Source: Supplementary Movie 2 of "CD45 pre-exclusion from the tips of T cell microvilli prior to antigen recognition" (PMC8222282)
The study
The authors use super-resolution imaging to map CD45 and antigen receptors on microvilli (thin, actin-based surface projections) of human and mouse lymphocytes, and film live T cells with antigen-presenting cells.

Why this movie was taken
It is part of the live-cell test of early T cell signalling. A mouse OTII-Rag2-/- CD4+ T cell, specific for ovalbumin, carries the calcium indicator Fluo-4 AM (brighter when calcium rises). It was mixed with mouse B cells pulsed with ovalbumin peptide; these carry no Fluo-4 (they were labelled with CellTracker Orange, not mentioned in the caption). A: label-free 3D optical diffraction tomography (grey, from refractive index) overlaid with Fluo-4 (green). B: Fluo-4 alone, a single plane, with intensity bar. C: the automatically found T cell region measured (magenta). D: mean Fluo-4 intensity in that region against time in seconds; check its axis range in each frame. 37 °C, 5% CO2; frames about 11 s apart for 5 min; field 37 x 37 µm.

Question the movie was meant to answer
How do the two cells interact at their surfaces, and does T cell calcium change over the recording?

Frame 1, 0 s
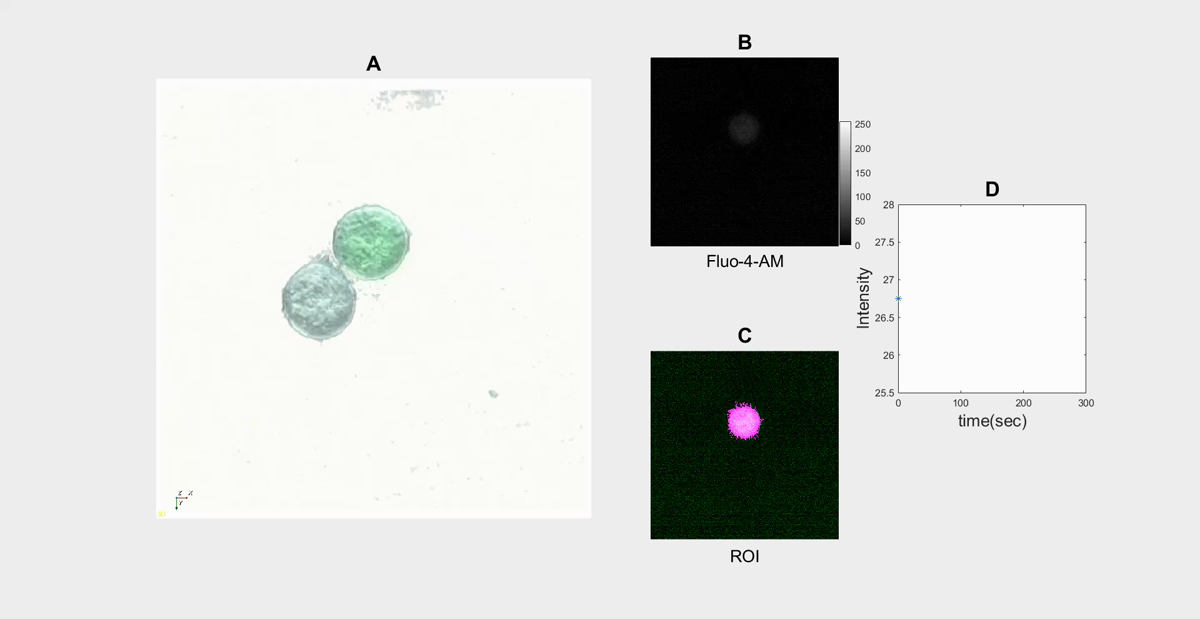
A T cell is meeting a B cell that may carry its antigen, and the pair has not yet built a broad, flattened synapse. The OTII T cell, identified by its Fluo-4, and the unlabelled, peptide-pulsed B cell are both nearly spherical, about 6 to 7 µm across, and meet only at a narrow zone. Fine, irregular material flanks that zone; it is probably microvilli or other thin projections from one or both cells, though single microvilli are not resolved here.

From other work, T cells probe partners with microvilli, whose tips can bring T cell receptors close to peptide–MHC class II. Binding lets Lck phosphorylate the receptor complex, while CD45, a phosphatase, helps set that signalling threshold. ZAP-70 and PLCγ1 then generate IP3, which empties ER calcium stores and opens Orai channels in the plasma membrane. Cytosolic calcium usually rises within seconds to minutes, often before the cell spreads. The movie tests whether this surface contact is followed by such a rise.

For now Fluo-4 is dim and fairly even through the T cell, averaging about 26.7 on a 0–255 scale. That fits resting calcium, but Fluo-4 is not ratiometric, and one point without a pre-contact baseline cannot prove it. The age of the contact is also unknown.

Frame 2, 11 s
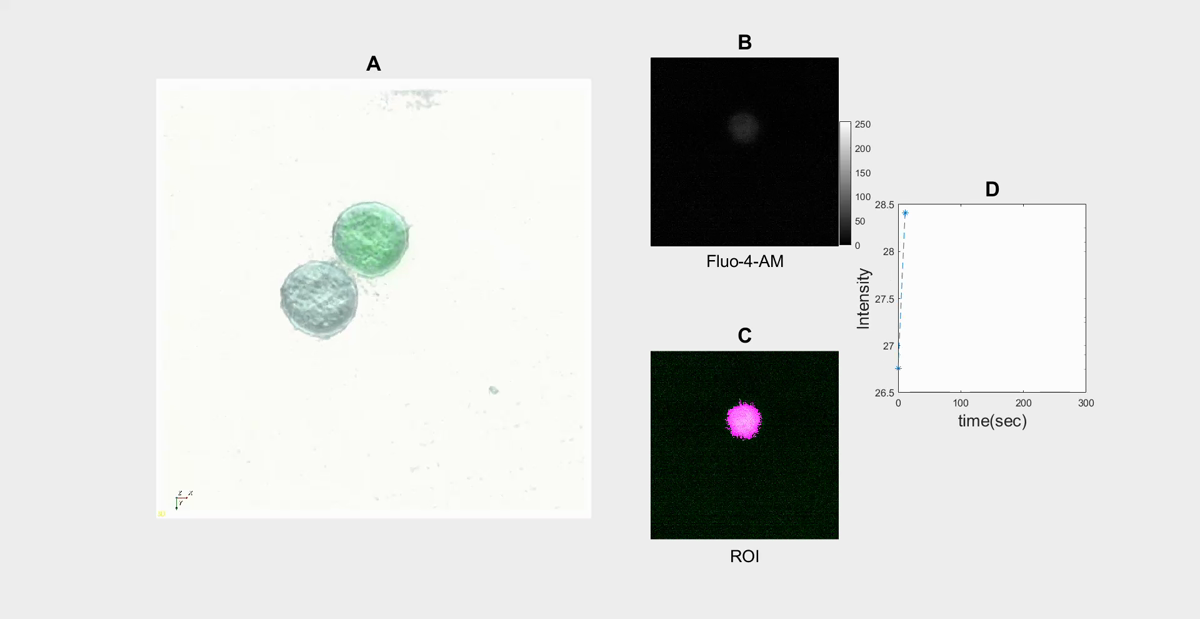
The T cell may be starting to raise its calcium, but the change is too small to call a response. Its mean Fluo-4 climbs from about 26.7 to 28.4, roughly 6%; the steep line in the graph comes from an axis spanning only two units, and the cell is still dim on the 0–255 scale. A first release of ER calcium by IP3 could begin this way, but so could a small shift in focus, a slightly different measured region or ordinary fluctuation, and two points cannot separate these. In other T cells, full store release with Orai entry usually brightens Fluo-4 much more.

The pair stays attached through the same narrow zone, and both cells remain round, so neither has visibly spread on the other. The fine material beside the contact looks rearranged, which may reflect moving projections, though 11 s sampling cannot follow individual ones.

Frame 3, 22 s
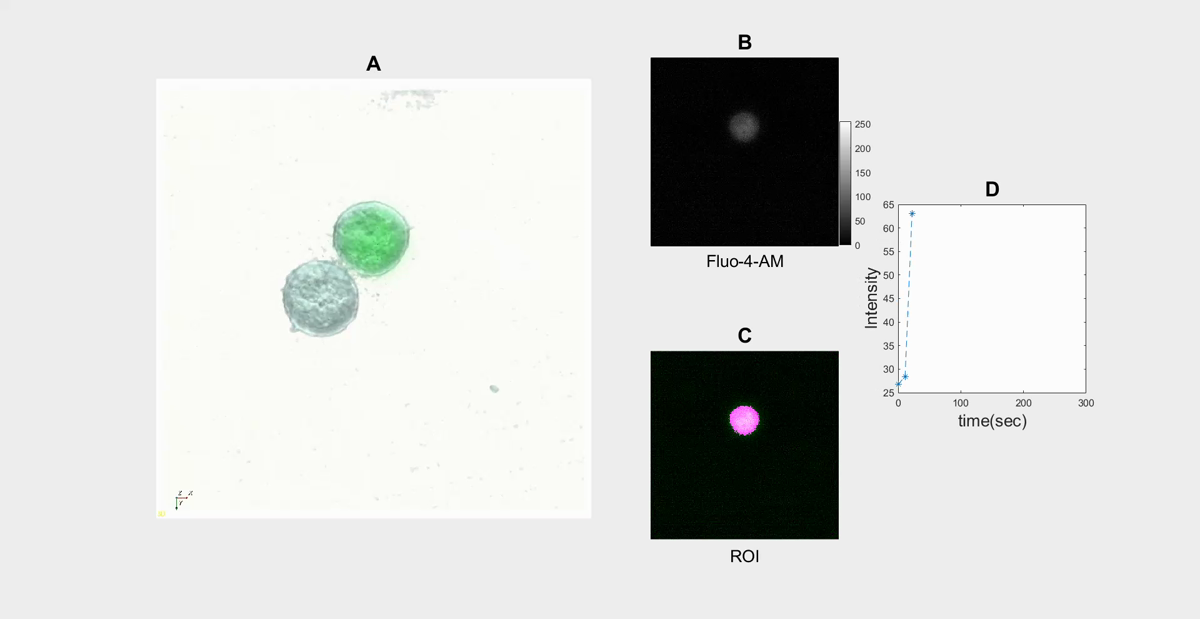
The T cell is now raising its cytosolic calcium in earnest. Its mean Fluo-4 jumps from about 28 to 63 in one 11 s interval, more than doubling, and the whole cell is visibly brighter, so the widened graph axis shows a real change. The measured region has tightened around the cell, dropping some dim edge, but that alone is too small to explain a doubling. The earlier 6% rise may have been the foot of this response, though it remains ambiguous.

So abrupt a rise fits IP3-driven ER release, probably joined by Orai entry; Fluo-4 cannot separate the two sources. The signal fills the cell rather than staying at the contact, as expected if calcium spreads across a small lymphocyte faster than the sampling.

Both cells remain round and joined by a narrow zone, so calcium has risen before any visible broad spreading. Recognition of ovalbumin peptide is the likely trigger, but no antigen-free control is shown here.

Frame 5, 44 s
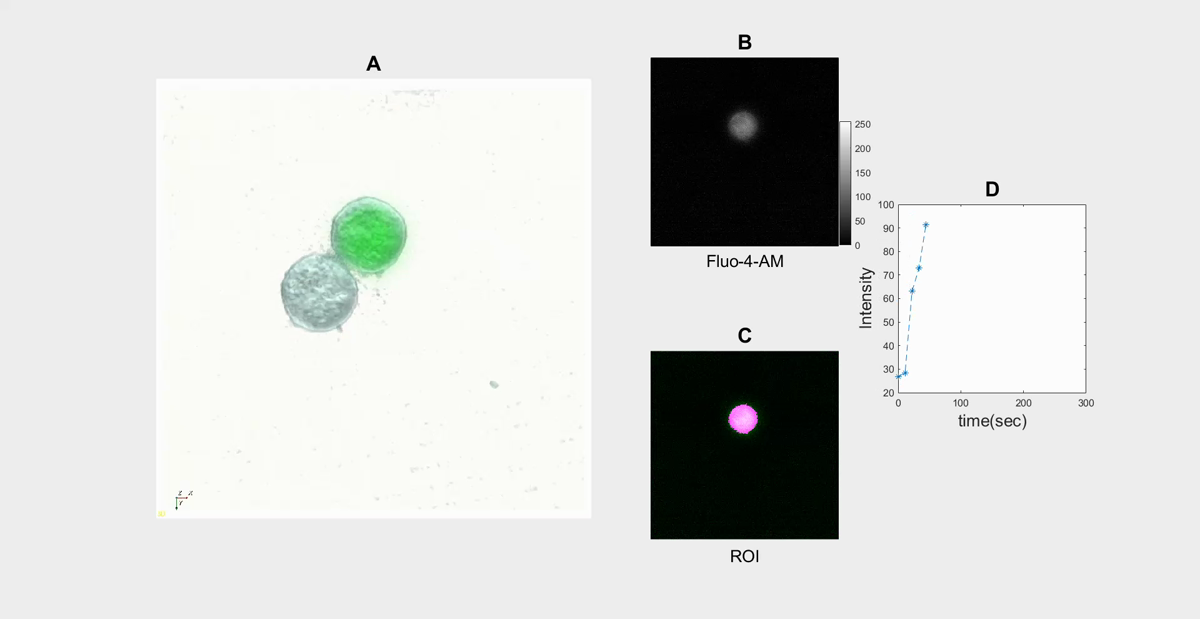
The T cell keeps driving its cytosolic calcium upward while it closes onto the B cell, so an early response is now accompanied by a firmer contact. Its mean Fluo-4 goes from about 63 to 73 and then 91, now roughly 3.4 times the starting value. The measured region stays about the same size, so it does not explain the gain, and the signal is well below the top of the display scale.

The climb is uneven: steep at first, slower for one interval, then faster again. One possibility is that early ER release is giving way to Orai entry as STIM proteins sense the emptied stores, but three intervals of a single-plane signal cannot separate those phases from focus changes.

At 22 s the two cell bodies barely touched, bridged by fine material; by 44 s the bright gap between them is gone and they join across roughly 3.5 µm, about half a cell width. Calcium therefore rose first and the contact tightened within the next 20 s or so. Shortened or folded microvilli plus integrin adhesion could pull the surfaces together, though one cell tilting over the other could look similar from above. The B cell also puts out a short projection on its free side. Neither cell has flattened broadly, and Fluo-4 shows no lasting hot spot at the contact.

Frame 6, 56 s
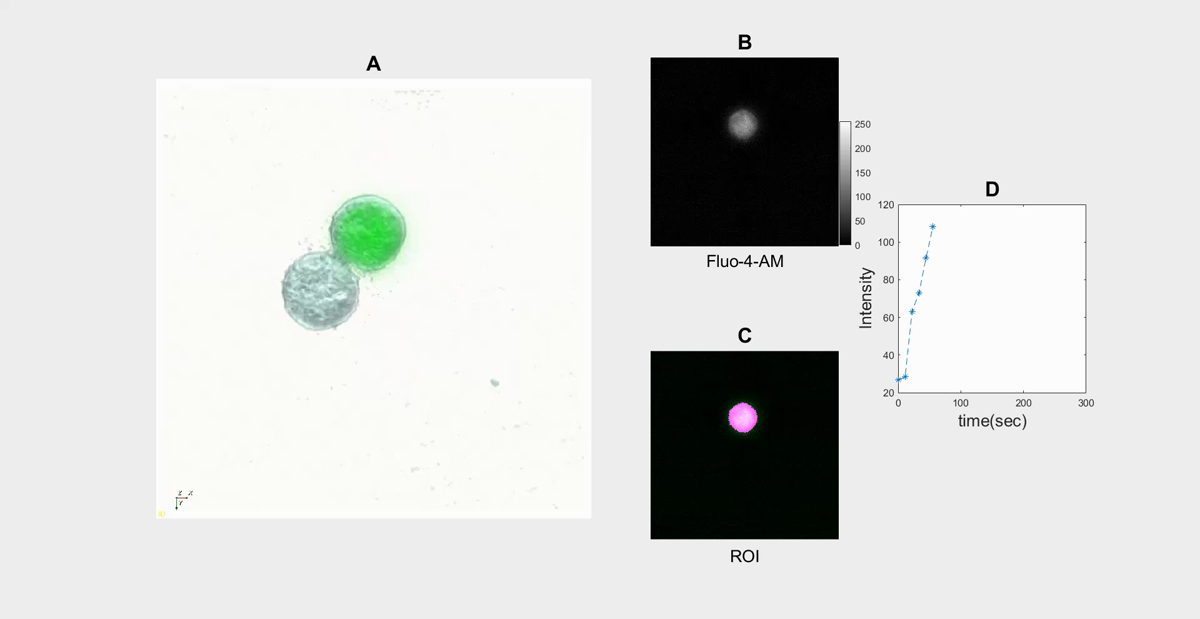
The T cell is still gaining cytosolic calcium, so release and entry together continue to outpace the pumps that clear it. Mean Fluo-4 rises from about 91 to 108, roughly four times the starting value, within a measured region of similar size. This gain of about 17 units nearly matches the previous one, so there is no plateau yet. The slower interval before 44 s therefore looks like a brief unevenness, not the start of decline.

ER stores are limited, and SERCA and PMCA pumps work against the rise, so continued filling some 45 s after the first small increase probably depends increasingly on Orai entry; this movie does not test that. Fluo-4 is also nonlinear, so fourfold fluorescence does not mean fourfold calcium.

The pair keeps the closer junction it had reached by 44 s, with no further widening, and fine material still shifts slightly beside it. Both cells remain round away from the contact, so strong signalling proceeds without the T cell spreading broadly over its partner.

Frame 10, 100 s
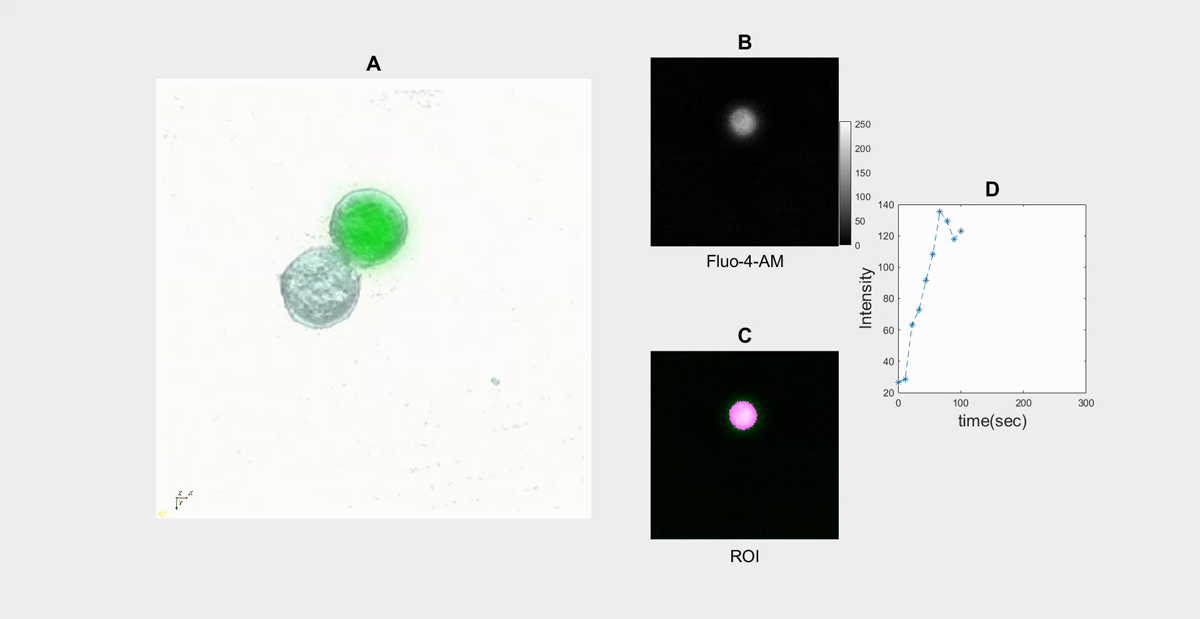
The T cell has stopped filling with calcium and entered a high, uneven plateau, where entry and release roughly balance clearance. Mean Fluo-4 makes a large jump, from about 108 to 136 at 67 s, five times the starting value. It then slips to about 130 and 118 before recovering slightly to 123 at 100 s. The measured region barely changes, and the brightest part of the cell stays below the top of the scale, so detector saturation does not explain the turn.

In other T cells, Orai entry sustains such a plateau while PMCA and SERCA pumps, mitochondrial uptake and calcium-dependent channel inactivation restrain it. Those brakes probably act here, but the dip and rebound are not yet an oscillation. Part of the fall is optical: the Fluo-4 image has begun to blur, moving some light out of the measured region.

The cells keep their closer junction, about 3.5 µm wide, and stay round elsewhere, so calcium has reached this plateau without a further step in spreading.

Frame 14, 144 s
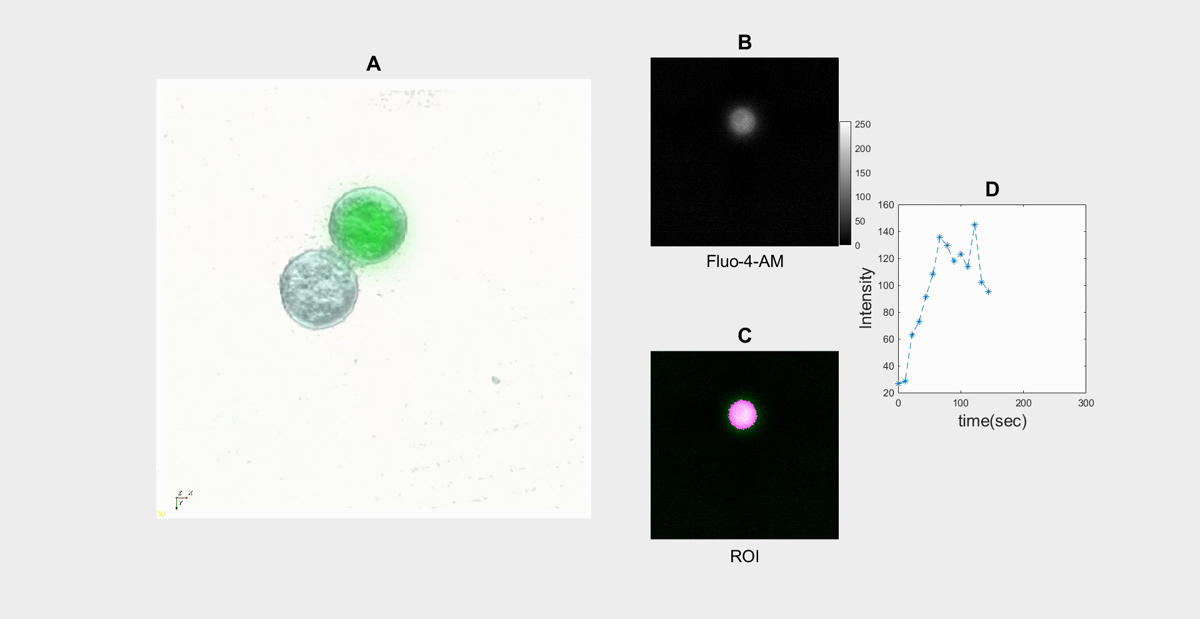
The T cell holds calcium well above its starting level, but its plateau now looks lower and more uneven. Mean Fluo-4 slips to about 114, leaps to 145 at 122 s, then falls to 102 and 95, still about 3.6 times the starting value.

Bleaching cannot produce the leap and is too gradual to explain the drop, and the measured region is nearly constant. A brief burst of ER release or Orai entry, followed by PMCA and SERCA clearance, is plausible, and T cells conjugated to B cells often oscillate (PMC7084896). But the spike is one time point, and in companion recordings from this study, T cells lying apart sometimes jump together from one frame to the next, so illumination or focus can imitate it. The two lower values after it are stronger evidence of decline.

The B cell pushes out a short, narrow protrusion, nearly 1 µm long, on the side away from the T cell at 122 s; it has shortened by 133 s and is gone at 144 s. Appearing and withdrawing this fast fits an actin-based projection or a small bleb. The pair stays joined, so the fall in Fluo-4 does not follow detachment.

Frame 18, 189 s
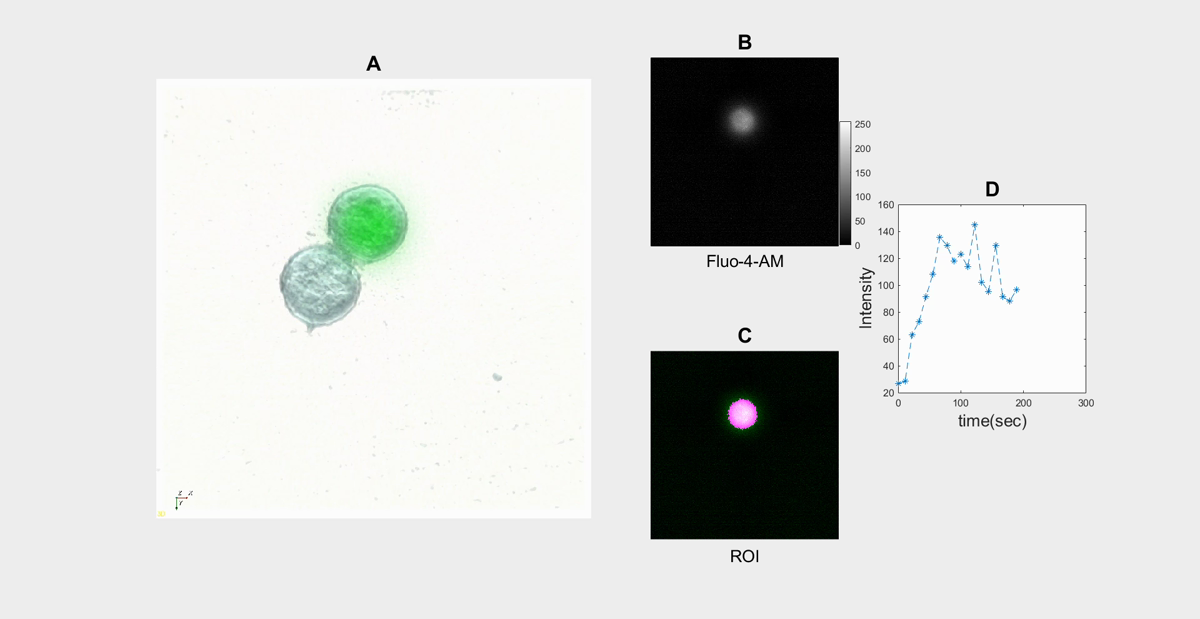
The T cell is holding its calcium well above the starting level, with another brief surge on top of a lower baseline. Mean Fluo-4 jumps from about 95 to 129 at 156 s, drops to 92 and 88, then edges up to 97, still about 3.6 times the start. The decline I suggested at 144 s has therefore slowed rather than continued steadily.

Two surges about 34 s apart could be calcium oscillation, perhaps through repeated ER release and refilling over continuing Orai entry. Yet each is a single time point, so 11 s sampling cannot establish a rhythm or exclude focus or illumination jumps. The Fluo-4 image is also blurring further, which moves light outside the measured region and makes the baseline look somewhat lower than it is.

The B cell extends its surface again at nearly the place where it did at 122 s: a small bump on the side away from the T cell at 178 s becomes a short, pointed protrusion, about 0.7 µm long, by 189 s. Repeated extension at one site suggests a locally active patch of cortex, perhaps a cluster of actin projections or a recurring bleb; without an actin marker, its cause is uncertain. The junction with the T cell keeps its width and does not become a broad synapse.

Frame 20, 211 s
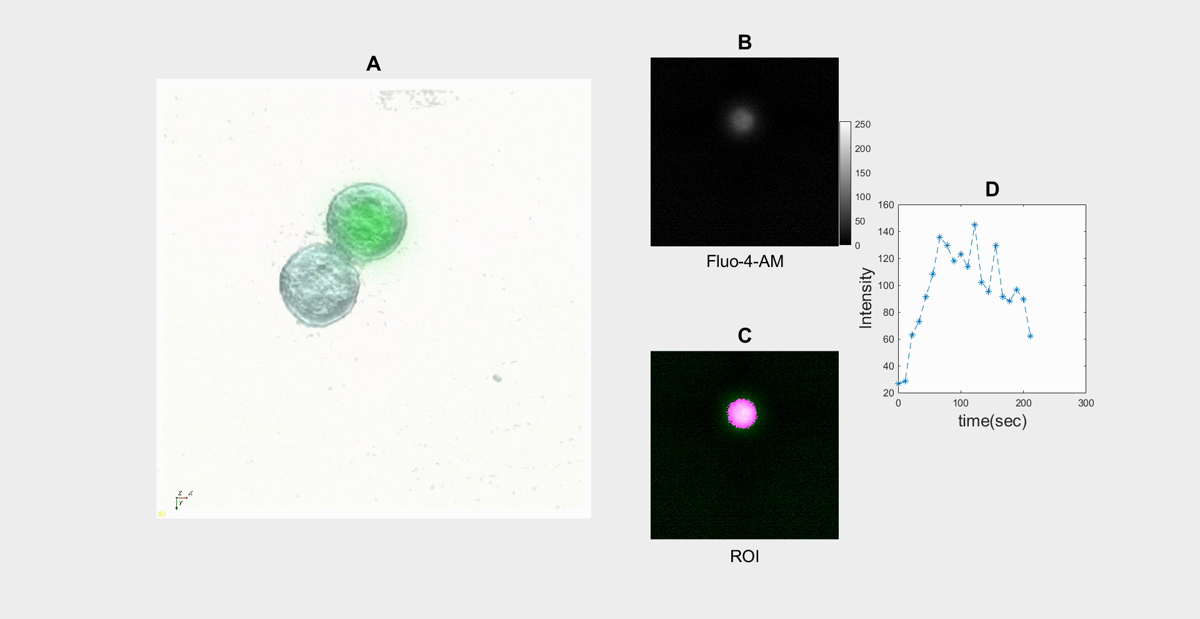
The T cell's Fluo-4 drops sharply for one time point, which could be a real trough in cytosolic calcium but cannot yet be read as a return to rest. The mean eases from about 97 to 90 at 200 s, then falls to 62 at 211 s, its lowest value since the initial climb but still about 2.3 times the start. The measured region is similar in size, bleaching would be more gradual, and light from the whole cell, including its blurred surround, falls by about a third too, so neither region nor simple blurring explains it.

A pause in ER release or Orai entry would let PMCA and SERCA pumps clear calcium this quickly. A shared imaging dip is also possible: in companion recordings from this study, T cells that do not touch sometimes dim and brighten together by up to about a third in one frame. The next values should help decide.

The B cell's protrusion shortens by 200 s, and only a low corner is left at 211 s, so this extension, like the one at 122 s, is transient. The pair stays attached, so lost contact does not explain the fall.

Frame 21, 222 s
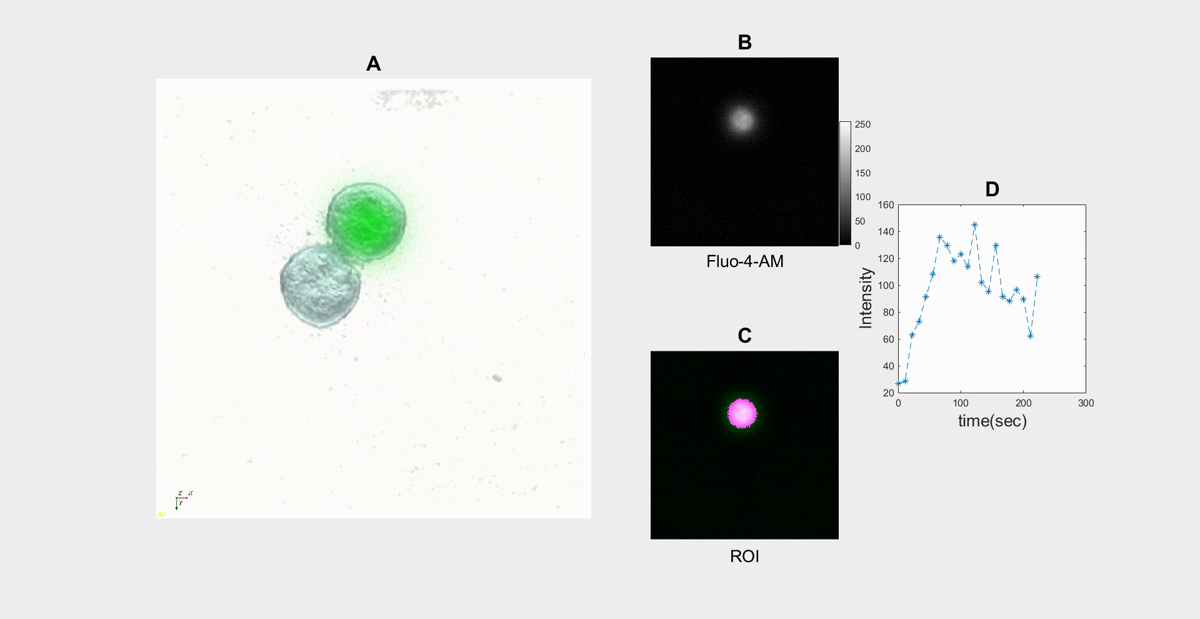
The T cell's Fluo-4 is back at its earlier raised level, so the low at 211 s was a one-frame dip and not the start of a return to rest. The mean climbs from about 62 to 106 in one interval, roughly four times the starting value, and the whole cell brightens within a measured region of similar size. Bleaching cannot reverse like this, but a momentary illumination or focus drop at 211 s could have made both the dip and the recovery.

If the dip is real, the T cell must have reopened its calcium supply within about 11 s, probably by renewed IP3-driven ER release, Orai entry or both, after pumps had briefly gained the upper hand. Either way the cell remains in a signalling state. The high points at 122, 156 and now 222 s are unevenly spaced, which suggests irregular fluctuations rather than a steady rhythm, though the sampling is coarse.

Both cells stay round away from their junction, and the contact is about as wide as before the dip, so the recovery needs no new contact.

